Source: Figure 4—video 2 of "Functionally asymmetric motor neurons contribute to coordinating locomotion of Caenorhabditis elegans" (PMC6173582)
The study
The authors use optogenetics, behavioural tracking and calcium imaging to test what the AS class of cholinergic motor neurons does in worm locomotion. By the wiring diagram, these ventral nerve cord neurons contact dorsal body wall muscle and the inhibitory VD motor neurons.

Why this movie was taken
It is one of a set in which AS neurons are silenced in the whole cord or only in anterior, midbody or posterior segments. A young adult crawls freely on an agar plate, kept in view by a tracker. Its AS neurons express ACR1, a light-gated chloride channel that hyperpolarizes them. The worm is seen in greyscale transmitted light; no fluorescence is shown. It is filmed for 20 s without blue light, then during 470 nm light. A label and 11-segment body diagram mark blue light on segments 3-4 (anterior). The caption gives 1.8 mW/mm², the methods 70 µW/mm² for ACR1. Playback is 3x; no clock or scale bar is visible in the frames supplied.

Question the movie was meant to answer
Does hyperpolarizing only the anterior AS neurons change body bending and crawling, and in which body regions?

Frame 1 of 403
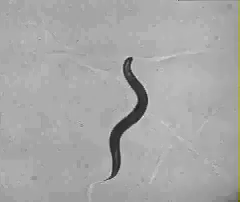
The worm crawls by passing dorsoventral bends along its body, and at this moment that motor system looks intact. It lies on its side, so the bends seen here in the plane of the agar are produced by dorsal and ventral body wall muscles contracting in opposition. Cholinergic motor neurons in the ventral cord excite the muscle, while GABAergic neurons relax the opposite side. AS neurons excite dorsal muscle and, by the wiring diagram, also VD neurons, which inhibit ventral muscle, so one AS cell could both contract the dorsal side and release the ventral side. In forward crawling, bends start near the head and travel tailward, partly because motor neurons sense bending of the neighbouring region.

The experiment will open ACR1 chloride channels in the anterior AS cells only. If these cells help the wave pass, bending should weaken or become ventrally biased there, and perhaps also further back, where the AS neurons are not lit.

No light label is shown, so this should be the baseline. The body carries smooth alternating bends from blunt head to tapered tail, and a groove in the agar continues from the tail tip, suggesting recent forward crawling. One frame cannot show speed, and dorsal and ventral sides cannot be told apart here.

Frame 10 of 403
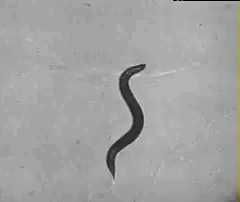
The worm is crawling forward, confirming what the groove suggested: its body muscles are passing the bends tailward in sequence. The midbody and posterior bends both shift toward the tail, and the small bend at the tail tip runs off the end, while the head curls progressively further to one side, deepening the front bend. Against the agar marks, the head and tail tip advance while the larger bends move little, so the body slides through its own curves and muscle force becomes thrust with little slip.

Head motor circuits probably drive the new bend, by contracting muscle on the inside of the curve while the opposite side relaxes. Behind it, cord motor neurons, AS cells among them, presumably relay bending from region to region, helped by stretch feedback in forward-active neurons. With no light label showing, this is the baseline: the bend in the anterior body and those further back remain deep and coordinated, giving a reference for anterior AS silencing.

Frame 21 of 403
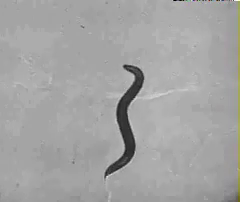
The worm has gone through roughly half an undulation cycle: its head muscles have switched sides, starting a new bend while the older ones travel tailward. The head first straightens, then curls the opposite way. Its earlier front bend is now behind the neck, the midbody bend has reached the posterior body, and the old tail bend has nearly run off the tip.

The switch probably reflects head motor circuits relaxing one muscle side as they excite the other. Cord neurons would then repeat this alternation segment by segment, with AS cells probably helping in the dorsal phase and, through VD cells, in ventral relaxation.

Against the agar scratch, head and tail both advance while the bends drift only slightly backward, so most of the wave becomes thrust. The former front bend loses about a quarter of its depth as it leaves the neck, whereas the midbody bend reaches the posterior body undiminished. With no light label visible, this is presumably normal baseline behaviour, so some flattening behind the neck would by itself be weak evidence for AS silencing.

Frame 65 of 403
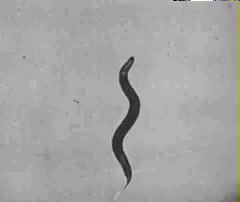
The worm keeps crawling forward with its motor circuit apparently intact, as its head muscles switch sides three times. Each swing leaves a bend that passes tailward, and the bend just behind the head at the last note has now reached the tail region. Relative to an agar speck, head and tail both gain roughly half a body length without reversing, while that bend drifts back only a little, so most of the wave still becomes thrust.

The second strong head bend forms during a longer swing to one side, and the next swing is shorter. Head circuits may be steering or varying their rhythm, but cord neurons, AS cells presumably included, still relay each bend. This larger bend stays well curved as it reaches the posterior body, so the flattening I noted earlier is not a constant feature.

No light label is visible, so this is probably still baseline. The useful test of anterior AS silencing will be whether bends stop passing or weaken over several cycles, beyond this normal variation.

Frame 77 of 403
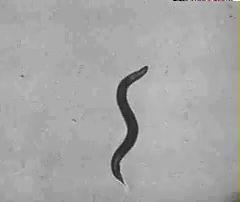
The worm is still crawling forward, now through one sustained head swing: muscle on one side of the head and neck keeps contracting without switching sides. The head turns increasingly across its direction of travel, and the bend behind it deepens. Head motor circuits probably hold this phase, with GABAergic inhibition likely relaxing the opposite muscle. It could be the start of a turn or just a large ordinary swing.

The older bends keep moving tailward along the body. The small tail-tip bend runs off the end, and the posterior bend takes its place and tightens, so the tail muscles still respond well. Relative to the agar speck, the tail advances roughly a sixth of a body length while the front and posterior bends stay almost fixed. The midbody bend slips back slightly.

With no light label visible, this is probably still baseline. Deep bends along the whole body fit cord neurons, presumably including AS cells, relaying the wave normally.

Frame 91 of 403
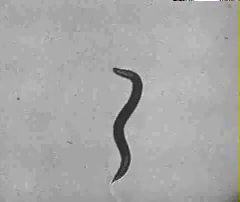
The worm completes about another half-cycle of forward crawling, so the sustained swing I noted was probably a large ordinary one rather than the start of a turn. The head muscles switch sides early in the interval; the head uncurls, then bends deeply the other way until it lies almost across the body axis. Head motor circuits have probably swapped excitation and inhibition between the two muscle sides.

The older bends keep their order: the front bend reaches the midbody, the midbody bend moves into the posterior body, and the old posterior bend runs off the tail. Cord neurons, presumably including AS cells, still relay the alternation. Against the agar specks, head and tail advance without reversal, but the former front bend slips back farther than in the last interval and becomes shallower. With no readable light label, this cannot be attributed to AS silencing; it is probably baseline variation, since bends flattened during passage earlier too.

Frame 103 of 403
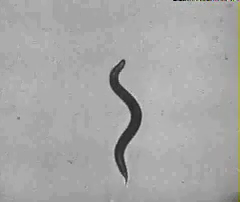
The worm keeps crawling forward by roughly another half-cycle, as its head muscles switch sides again. The head uncurls quickly at first, then bends more gradually the other way, leaving a new bend at the neck. Head circuits have probably swapped excitation and inhibition between the two muscle sides.

The sharp front bend broadens as it passes into the midbody but stays deep, so it does not repeat the flattening of its predecessor. That predecessor moves from the midbody into the posterior body, and the old posterior bend nearly runs off the tail. Cord neurons, presumably including AS cells, are thus still relaying the wave through the anterior body.

Against the agar specks, the head advances about a fifth of a body length and the tail somewhat less, while the front bend slips back more than the one behind it. No light label is shown, so this remains baseline, and the bend-to-bend differences in depth and slip are the worm's normal variation.

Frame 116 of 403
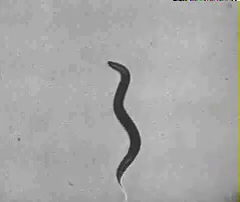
The worm crawls forward through about another half-cycle, with its head muscles again swapping sides. The head straightens gradually from one side, then the nose hooks the other way and the whole head swings across the body axis late in the interval. Head circuits probably recruit muscle at the nose first, with the neck following, while inhibition releases the opposite side.

Behind it, the former neck bend passes into the anterior body, the midbody bend moves into the posterior body, and the old posterior bend tightens close to the tail tip. Against the agar specks, head and tail gain about a sixth of a body length while these bends slip back only slightly, so thrust is efficient and the tail leaves a lengthening groove.

The neck bend loses over a third of its depth as it enters the anterior body, while the bend ahead of it barely changes. With no light label shown, this is baseline: neck bends are usually the sharpest and relax as the wave moves into the body. The wave passes through the anterior body without stalling.

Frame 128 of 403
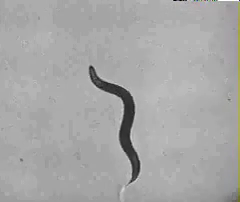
The worm goes through about another half-cycle of forward crawling, and its head muscles first extend the current swing and then reverse it. The head keeps turning until it lies almost across the body and the neck bend sharpens. In the second half the nose flips the other way and the head follows, again suggesting that head circuits recruit nose muscle first.

The neck bend broadens into the anterior body but stays deep, so anterior muscle still responds strongly on that side, with cord neurons probably relaying the bend. The old tail bend runs off the tip as the posterior bend replaces it and tightens slightly.

Against the agar speck, the tail gains about a seventh of a body length, but the bends slip back more than last time. Only the bend entering the midbody flattens, by about a fifth, which may cost some thrust. With no light label shown, this is again baseline variation, and the wave passes without stalling.

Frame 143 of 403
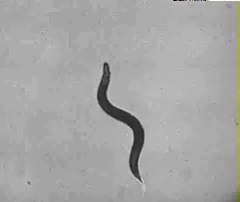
The worm makes about another half-cycle of forward crawling, and its head muscles carry out a smaller swing than the last. The nose-first reversal seen earlier brings the head over to the other side, deepening the neck bend; late in the interval the nose swings back. Head circuits have probably begun shifting excitation to the opposite muscle again.

The large front bend passes into the midbody, broadening without losing depth, so its muscles are still strongly recruited. The shallow midbody bend deepens again as it becomes the posterior bend, while the old posterior bend runs off the tail tip. Cord neurons, presumably helped by stretch feedback, still carry both phases rearward. Against the agar speck, head and tail each gain about a fifth of a body length, and both bends slip back by less than a tenth.

The earlier flattening has therefore reversed farther back. With no light label shown, this sets a baseline in which a bend can thin in the midbody and recover toward the tail with AS cells presumably working.

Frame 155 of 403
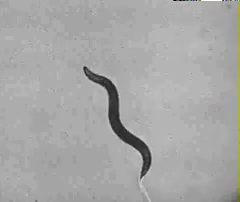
The worm makes another half-cycle of forward crawling, with both bend phases still travelling tailward. Its nose swings over quickly and the neck bend sharpens until the head lies nearly across the body. This bend then opens and moves backward while the nose starts to turn the other way, as head circuits probably shift excitation between muscle sides.

The former neck bend loses about a third of its depth as it passes through the anterior body into the midbody, much as earlier bends did. The opposite bend moves into the posterior body still deep, and the old posterior bend runs off the tail. Against the agar speck, the head gains about a tenth and the tail about a seventh of a body length with little slip, so thrust is intact.

No light label is shown, so this is still baseline. Cord neurons, presumably including AS cells, are relaying bends with the usual loss of depth behind the neck.

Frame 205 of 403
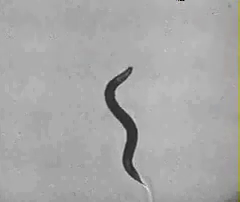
The worm goes through about one and a half undulation cycles, and its cord still carries both bend phases from neck to tail. The head muscles swing to one side, to the other and back again, with the nose leading each reversal. This probably means the head circuits keep alternating excitation and inhibition normally. The tail stays in line with the groove it leaves and the worm advances about half a body length, so crawling remains forward at its usual pace without a visible reversal.

The first new neck bend moves through the midbody into the posterior body and stays well curved. The bend ahead of it becomes shallow by the posterior body before reaching the tail. The earlier flattened bend curved the other way, so weakening is not confined to one side.

With no light label yet shown, flattening on both sides belongs to the baseline. The newest bend, just behind the neck, is deep.

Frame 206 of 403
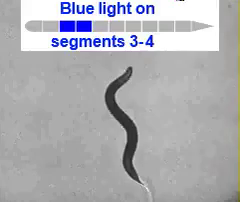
The anterior AS neurons now begin to be silenced: the label announces blue light on segments 3-4, the stretch just behind the neck where the worm holds its deepest bend. ACR1 should open within milliseconds, letting chloride hyperpolarize or shunt these cells, so they release less acetylcholine onto dorsal muscle and VD neurons. AS cells further back are unlit and should keep their own excitability.

No body response is visible yet. The front bend and those behind it keep their depth and position, and only the nose tip starts to turn the other way, probably an ordinary swing driven by head circuits ahead of the lit region. One frame is too short for muscle to relax noticeably.

At baseline, bends on both sides often lost a quarter to a third of their depth behind the neck, yet kept a steady tailward pace and drove the worm forward. Whether this front bend now stays deep and passes tailward at that pace is the first real test.

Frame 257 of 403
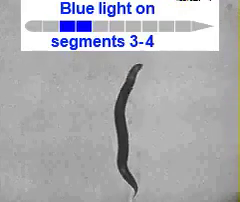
The worm slows sharply as anterior AS silencing takes hold, and its wave weakens and lags on the way back. Against the agar it advanced about 0.12 body lengths per second at baseline (taking ten frames per second); this falls to under half in the first 2.5 s of light and to about a third in the next 2.5 s, without a visible reversal. The bend present at light onset keeps some depth but takes nearly 4 s to reach the posterior body, against just over 2 s before. The opposite bend, formed at full depth at the neck just afterward, fades to about a third of its usual depth, until the midbody is nearly straight. The next neck bend sharpens, then opens into a broad, shallow curve. In the unlit posterior body, the older bend nearly stalls for over a second before moving on to the tail.

Silenced anterior AS cells probably give dorsal muscle less excitation and VD neurons less drive, so neither contraction nor ventral release is complete. Unlit neurons further back may lag because they get weaker or later stretch feedback from the region ahead.

The head muscles, ahead of the light, still swing fully, but with only two clear reversals where about three occurred over a similar span before, perhaps because the cord feeds back on head circuits. The wave is weakened but not blocked. Ordinary variation needs excluding over further cycles.

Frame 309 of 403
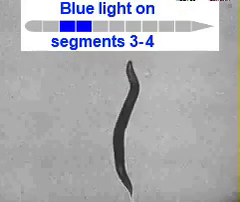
Bending is now weak along the whole body, although the light covers only anterior segments, and crawling has nearly stopped. The anterior and midbody bends have about a third of their baseline depth, and the worm gains only about a tenth of a body length in 5 s, roughly a sixth of its baseline pace, without a clear reversal. The lit anterior body probably passes on too little curvature to recruit unlit neurons further back through stretch feedback.

The head muscles reverse three times and still bend the neck on both sides, though less deeply than at baseline. The bend that follows the first reversal fades as it enters the anterior body, leaving that stretch almost straight. The opposite bend keeps what depth it had through the midbody, reaching the posterior body about half as curved as usual. By the end, the next bend on that side runs into it, forming one long curve from midbody toward the tail, with no opposing bend between.

This asymmetry is what anterior AS silencing could cause: weaker dorsal excitation and, through VD cells, incomplete ventral relaxation, favouring ventral bends. However, I cannot tell which side is ventral, and steering could also bias bending. The head's slowing I noted earlier is not sustained here.

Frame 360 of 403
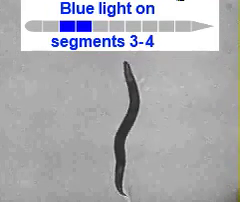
Anterior AS silencing leaves the wave passing, but with little thrust, and bends on one side weaken more as they travel back. The neck bend present at the start fades, leaving the anterior body and midbody almost straight, whereas the opposite bend ahead tightens in the posterior body and reaches the tail at full depth. Its successor on that side is shallow behind the neck, then begins to deepen toward the posterior midbody, so unlit cord neurons can probably rebuild curvature locally; other work shows that posterior motor circuits can generate bends when neck neurons are inhibited (PMC5780042). Reduced dorsal excitation and VD drive could explain the bias.

The worm still gains only about a tenth of a body length in 5 s, while the recovering bend slips back nearly three times as far. Strong posterior bending without matching anterior bends therefore gives little propulsion.

The effect is partial: the newest bend on the weaker side sits broad but clear in the anterior body, so muscle there still contracts, perhaps through other cholinergic neurons.

The head reverses only twice, though strongly. Counting reversals since light onset, its rhythm is somewhat slower overall than at baseline, so I was too quick to dismiss feedback from the cord. Ordinary variation or steering remains possible, and which side is ventral is still unknown.

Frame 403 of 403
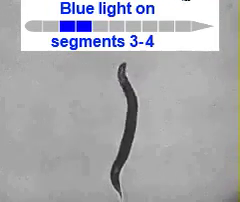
Head movement now largely uncouples from the body wave. The head and neck muscles reverse about five times, faster than at baseline but with smaller swings, and the neck bends on one side fade without entering the anterior body. That stretch holds the opposite bend throughout, and by the end it has broadened into one long, shallow curve through the midbody. With anterior AS cells silenced, weaker dorsal excitation and VD drive probably stop anterior muscle from following rapid head commands.

The posterior bend moves tailward in steps: it pauses for about a second in the unlit segments, then deepens again as it approaches the tail. Against the agar, the worm gains about a tenth of a body length in 4 s, the same slow crawl as in the preceding 10 s, while that bend slips back about twice as far. Uncoupling of the head therefore does not bring a further loss of speed.

The held bend is on the side I called weaker, so my fixed one-sided bias does not hold, and neither does lasting head slowing. Anterior AS cells probably help pass bends into the body, but a spontaneous change to head-casting, or a blue-light response, could look similar in one worm.

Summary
*C. elegans* crawls when head circuits start alternating bends and ventral cord motor neurons relay them tailward. AS neurons excite dorsal muscle and, through VD cells, probably help relax ventral muscle. Taking the stated 20 s baseline as ending at the light label (frame 206), I estimate about ten frames per second of real time.

From 0 to 20 s, the head muscles reversed about every 1.6 s. Bends of both phases travelled to the tail and the worm advanced about 0.12 body lengths per second without visible reversal, although bends often lost some depth behind the neck (frames 1-205). Light on segments 3-4 from about 20 s should hyperpolarize the anterior AS cells. Within 5 s the worm slowed to about a third of its baseline pace, bends took nearly twice as long to travel back, and a newly formed neck bend faded before the midbody. From 25 to 40 s it crawled at about a fifth of its baseline pace or less. Bending first fell to roughly a third of its former depth in the anterior body and midbody and was weak at the tail too; later, bends of one phase grew deep again in the posterior body (30-35 s). From 35 to 40 s, the head swung rapidly but its bends did not enter the body, and the anterior body and midbody held one shallow curve.

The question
The movie answers this largely, for one worm. With anterior AS neurons lit, bends weaken in the lit anterior body and in the unlit midbody (frames 206-403). The unlit posterior body is weakened at first (257-309) but partly recovers on one side (309-403). Even head bending is about a third weaker after the first 5 s. Frame 403's long, shallow curve contrasts with the deep alternating bends of frames 1, 77 and 206. Propagation slows but is not abolished. Crawling is impaired from the first seconds of light, not just late, and the bends slip back farther than the worm advances.

The movie does not establish cause. It shows one worm, no light-off recovery and no control lacking functional ACR1. In the companion movies, a worm lit on midbody segments and one lit on posterior segments kept bends about as deep as before light, which argues against blue light alone flattening the body, but each is a single worm lit in a different place. Dorsal and ventral sides were not identifiable, so a ventral bias remains untested.

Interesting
1. Head bending uncouples from the body late in the light period (frames 360-403), although speed had already dropped 10 s or more earlier. Anterior AS cells may help transfer head bends into the cord. I am moderately sure of the uncoupling, but not its cause. Repeated light pulses with retinal-free controls, measuring head-body phase, would test this.

2. Some bends that are shallow behind the neck deepen again in the unlit posterior body, two- to fourfold, but only on one side (frames 296-403); opposite bends keep fading. In other work, inhibiting all cholinergic neurons in the neck weakened the neck wave more than the tail wave and left the tail able to undulate at its own rhythm (PMC5780042), so local posterior circuits may rebuild curvature here. I am moderately sure of the pattern, since only two bends show it. Silencing posterior AS or B-type neurons as well should prevent recovery if they supply it.

3. Head rhythm becomes uneven in the light: about eight reversals in the first 15 s, then five in about 4 s, with an overall rate close to baseline. Other work found that inhibiting the neck slows the head and that rhythmic midbody inhibition can entrain it (PMC5780042), so the cord may feed back on head circuits. Spontaneous behaviour is equally plausible here; my confidence is low. Head-bend timing could be compared across many worms while anterior, midbody or posterior AS cells are silenced, with matched blue-light controls.

